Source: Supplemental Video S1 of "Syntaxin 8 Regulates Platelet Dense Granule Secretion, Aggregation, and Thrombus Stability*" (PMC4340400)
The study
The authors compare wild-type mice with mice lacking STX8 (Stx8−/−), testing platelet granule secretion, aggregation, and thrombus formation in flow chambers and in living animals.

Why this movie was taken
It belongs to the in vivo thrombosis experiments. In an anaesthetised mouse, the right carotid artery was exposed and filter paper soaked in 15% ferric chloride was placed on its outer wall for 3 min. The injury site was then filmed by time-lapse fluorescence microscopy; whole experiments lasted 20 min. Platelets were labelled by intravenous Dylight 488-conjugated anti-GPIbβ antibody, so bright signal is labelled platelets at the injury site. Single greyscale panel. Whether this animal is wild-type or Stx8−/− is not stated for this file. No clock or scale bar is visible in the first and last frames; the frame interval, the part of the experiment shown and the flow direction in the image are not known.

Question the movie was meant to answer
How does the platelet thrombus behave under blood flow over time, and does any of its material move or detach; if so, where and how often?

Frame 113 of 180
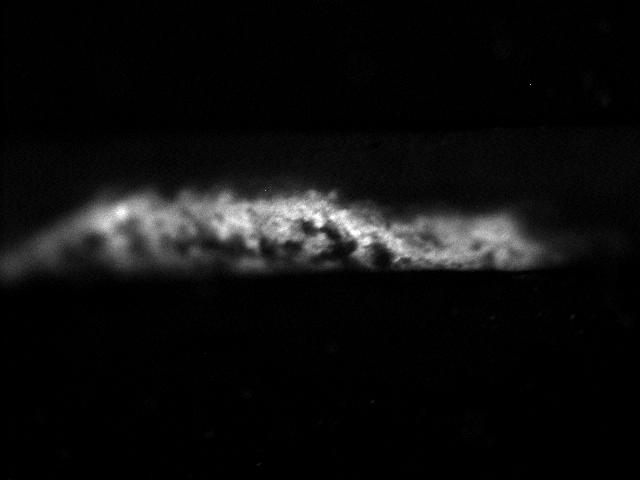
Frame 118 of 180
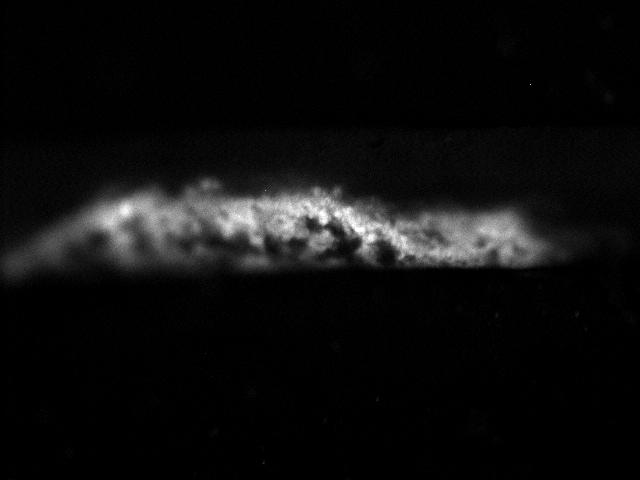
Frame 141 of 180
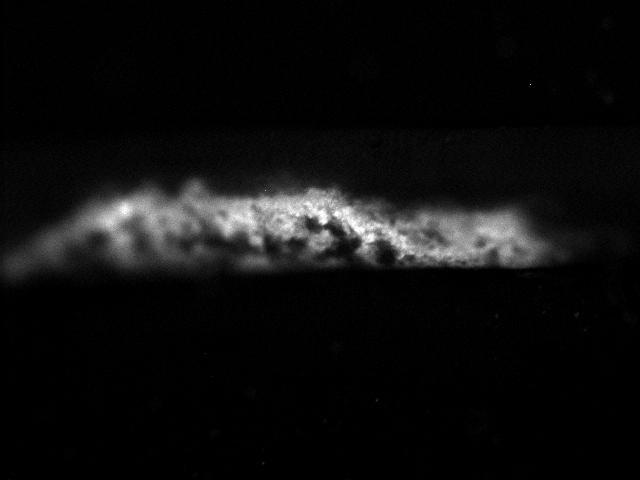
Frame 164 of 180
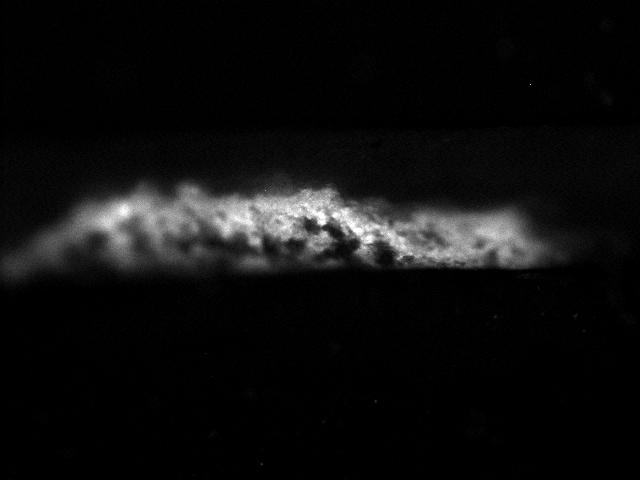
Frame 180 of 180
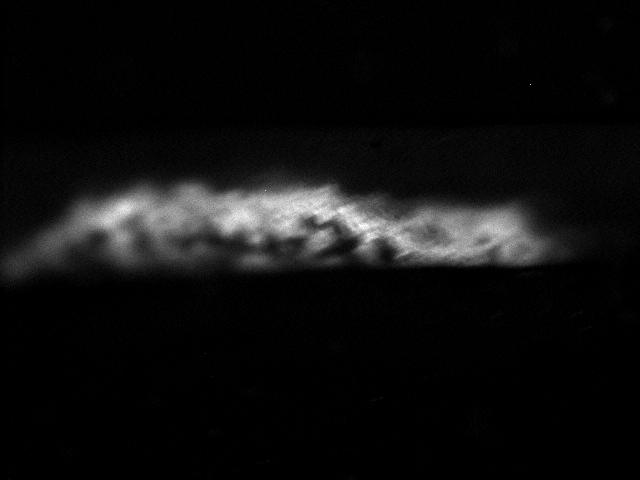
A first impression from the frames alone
A pulled-out platelet cluster is arrested and kept instead of embolizing. A low bump is drawn into a soft tuft by 118 and displaced toward the thick end. It settles as a rounded knob beside the shoulder by about 126 and remains attached to 180, gradually flattening. The earlier flank knob was lost after a similar lean, so the same clot shows both outcomes. The cluster may have been caught by stiffening tethers, by new bonds with the neighbouring bump, or by reaching shelter behind it. Surface re-adhesion could be a way a thrombus limits shedding.

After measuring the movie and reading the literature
One sliding clot fragment stays on the clot
In one mouse artery clot, one small lump of platelets slid along the clot surface, slowed on top of the next lump and was still there when the film ended, whereas another sliding lump in the same clot was lost.

First, what is missing. The tests that would show why the cluster stayed (fibrin and integrin labels, a blocker, 3D imaging) cannot be run on this file. The search for escaped debris has no positive control. The second movie gave no clear repeat (0 of 1).

A platelet clot in an artery has a firm core and a loose shell, and flow tears pieces from the shell. Fig. 7C of the source shows one such piece dislodging, rolling with the flow and leaving. The first reader saw a cluster that began in the same way but stayed.

The movement is real. With frames aligned to the core, a bump at x about 232 px rises at frames 114-115 and is carried left to 204 by frame 118, then slows to 193 by 128 and creeps to 185 by 170-180. Its origin is left bare and the landing site rises. The core moves by about 1 px over frames 130-180.

A stricter signal test, using only sharp frames and normalised to the core, showed the origin losing 21.7k and the landing side gaining 16.2k. Most of the material is therefore accounted for, but a quarter is not; the deficit is near the scatter, so some shedding remains possible. The space between origin and cluster darkens below its level before the bump grew, so no strand is seen there, though one could be hidden in depth.

Of 4 tracked slides in this clot, 1 was clearly retained and 1 clearly lost: the flank knob fell from 30.3k to 14.8k at frames 87-90. A third seems to have moved downstream during frames 30-50, but its key frames are blurred; a fourth lost about a quarter of its signal. Two outcomes in one clot are thus shown once each. No rate can be drawn, and the retained knob is followed only to the end of the film, so it may have left later.

Two points of the reader's account change. The motion is probably downstream, judging from the arrow in Fig. 7C. The knob was not in shelter: it rested on top of the next bump, as the highest point nearby. 'Arrested' should read 'braked', since its late creep is close to that of its neighbours. That re-adhesion limits shedding is untested.

The nearest known result is the source paper's own rolling fragment. In the passages read it does not describe one that stays. A model shows peeled pieces lodging briefly downstream; another shows downstream deformation and detachment. Two mechanical papers could not be opened. What remains new is one measured case of a rolling fragment kept to the end of filming. It suggests that counts of departures may miss dislodgements that are not completed.

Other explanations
1) Stretch on a strand still rooted at the origin: about 0.15. For: rapid braking. Against: the gap falls below its earlier level; a strand within or behind the clot would be hidden.
2) Partial loss, with the rest retained: compatible with the best explanation; up to about a quarter of the moved signal.
3) The cluster left and another was caught at the same place: about 0.05. Against: few-pixel steps in frames 113-119. The search for luminal debris found none but has no positive control, so it does not count.
4) Focus, drift or wall motion: about 0.03. Against: some 45 px of motion relative to a core steady to about 1 px, visible in sharp frames.
5) Growth of the old bump by recruitment: about 0.07 as main cause; it probably contributes to the late rise (sum 77.5k to 96.1k by 170-179) but not to the transfer at 113-119.
6) Shelter in a neighbour's lee: disfavoured; the knob rests as the highest point of the local margin. Depth unknown.

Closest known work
Nearest: PMC4340400 (source, opened in passages, Fig. 7C viewed): same rolling of a shell fragment; there it leaves, here it remains to the end of the film. That outcome is all that is left as new.
PMC10275038 (opened in passages; simulation): viscoelastic thrombus with bonds breaking and forming; peeled pieces lodge briefly at a stenosis and are then pushed on. Differs: computed, whole pieces, stenosis.
PMC7224566 (opened in passages; simulation): low-density thrombus deforms downstream and small pieces detach; it notes a lack of quantitative in vivo data on deformation and embolization. No retained rolling cluster found in those passages.
PMC2853564 (opened in passages): counts shed emboli and P2Y12 stabilisation only.
PMC8745592, PMC5889774, PMC13004377 (opened in passages): shell instability, review and model; no retained cluster found.
PMC5721151 and PMC10912926 could not be opened and may overlap.

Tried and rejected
Duplicate frames (none); drift (removed); focus and brightness (sharp-only, core-normalised repeat; this weakened my earlier statement that signal is conserved). Kymograph at rows 140-152 lay above the clot and was useless. Luminal debris search has no positive control. Small beads at x 325-350 appear at about frame 104 and stay with rising signal (7.8k to 11.0k); they show growth, not sliding, so they were not counted as a repeat. Late creep of the knob (4-6 px over frames 130-180) is only slightly more than its neighbours' (1-3 px), so it is largely shared surface motion. Slides were picked from the edge kymograph by eye, so 4 is not a full census.

